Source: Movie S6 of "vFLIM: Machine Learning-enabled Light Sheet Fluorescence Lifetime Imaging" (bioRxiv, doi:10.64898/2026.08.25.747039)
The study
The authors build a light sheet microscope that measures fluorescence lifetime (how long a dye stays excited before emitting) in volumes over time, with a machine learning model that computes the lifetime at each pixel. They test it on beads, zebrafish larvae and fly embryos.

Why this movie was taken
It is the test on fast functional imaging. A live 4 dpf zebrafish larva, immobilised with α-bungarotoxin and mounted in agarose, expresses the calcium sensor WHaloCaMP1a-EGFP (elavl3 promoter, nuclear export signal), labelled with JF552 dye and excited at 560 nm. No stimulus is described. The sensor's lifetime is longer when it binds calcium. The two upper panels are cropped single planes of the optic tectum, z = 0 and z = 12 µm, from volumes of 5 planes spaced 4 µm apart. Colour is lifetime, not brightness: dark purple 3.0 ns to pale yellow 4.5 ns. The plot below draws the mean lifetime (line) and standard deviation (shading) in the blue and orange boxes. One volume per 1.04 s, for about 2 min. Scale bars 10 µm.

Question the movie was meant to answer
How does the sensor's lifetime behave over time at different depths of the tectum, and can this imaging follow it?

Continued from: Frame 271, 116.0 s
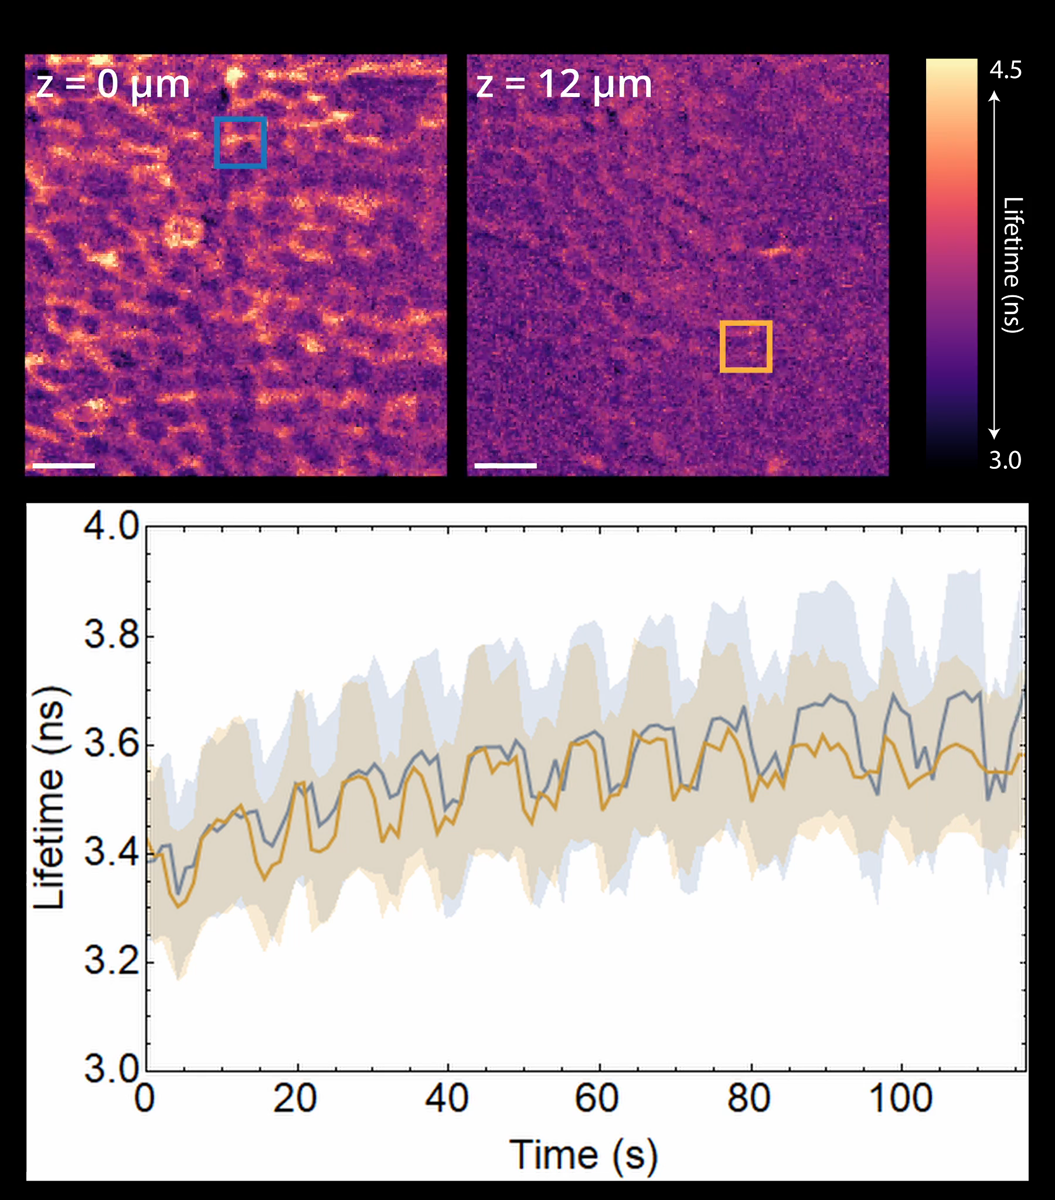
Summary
WHaloCaMP1a reports neuronal calcium: calcium-bound calmodulin relieves quenching of JF552 and lengthens its lifetime (PMC11466818). In this tectum, lifetime lengthened slowly while the tissue moved in and out of the planes. The surface box rose from about 3.4 to 3.6 ns by 45 s, then reached 3.7 ns late. The 12 µm box reached about 3.6 ns by 58 s and flattened. Dips recurred near 4, 16, 23, 32, 40, 52, 61, 71, 81, 96, 103 and 112 s, as cell outlines changed together, probably through displacement along depth. No neuron showed a brief, separable calcium transient.

Individual structures did not all follow the climb. The cluster that was brightest at 0 s stayed long until about 25 s, then shortened from about 4.4 to 4.0 ns by 65 s, its rings fading in place. The elongated patch lengthened by about 0.2 ns until 28 s, then shortened again. The rosette bright at 105.3 and 116.0 s is a different group of outlines that emerged slowly. The tissue also crept sideways, by about 1.3 µm at the surface and 0.8 µm deeper. Allowing for that, the surface pattern stays largely the same from hold to hold, so changing cells are unlikely to explain most of the climb.

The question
Partly. The imaging follows lifetime at both depths volume by volume: a shared early climb, recurring dips, and a later split, with the surface near 3.7 ns and the deeper region near 3.58 ns at 116.0 s. The displaced frames at 50.7 and 80.8 s, against the returned frames at 105.3 and 116.0 s, show that structure changes with lifetime. The movie's legend reads the fluctuations as calcium, but the dips are better explained by motion, and the movie does not show that the climb is calcium: there is no stimulus, motion control or calcium-insensitive reference. At steady positions, a soma-sized rise of 0.2 ns decaying over about 2 s should have stood out; one of 0.1 ns would usually be missed, as would events shorter than the 1.04 s volume. Spontaneous tectal activity is known at this age (PMC8075578), so small or brief events may have gone unseen.

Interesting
1. The tectum shifts every 7-15 s despite muscle block, with the 12 µm plane usually about one volume ahead both leaving and returning. Larval hearts beat at about 4 Hz (PMC8771564), so an aliased heartbeat could give this steady lead; gut movement or mounting instability could also move the tissue. I am fairly sure of motion, unsure of its source. Faster single-plane imaging alongside the heart, with EGFP as a structural reference, would test it.

2. Nearly all the surface tissue lengthens, by about 0.26 ns, and dark cell centres rise as much as cytoplasmic outlines. That favours a shared background, bleaching or measurement shift over firing in particular neurons. The opposite trend of the cluster and patch is local, so slow calcium decline, bleaching or slight axial creep may act there. My confidence in calcium is low. Motion-corrected imaging at several light doses, with a calcium-insensitive JF552-HaloTag control and silenced neurons, would separate these.

3. Surface swings grow to nearly 0.2 ns while deeper swings shrink to about 0.05 ns. After about 50 s the displaced surface section stops lengthening while the returned one keeps rising. This could reflect rising cytoplasmic calcium in one layer, a growing displacement, or uneven bleaching. The divergence is clear, its cause uncertain. Registered volumes, per-cell lifetimes and photon counts would test it.

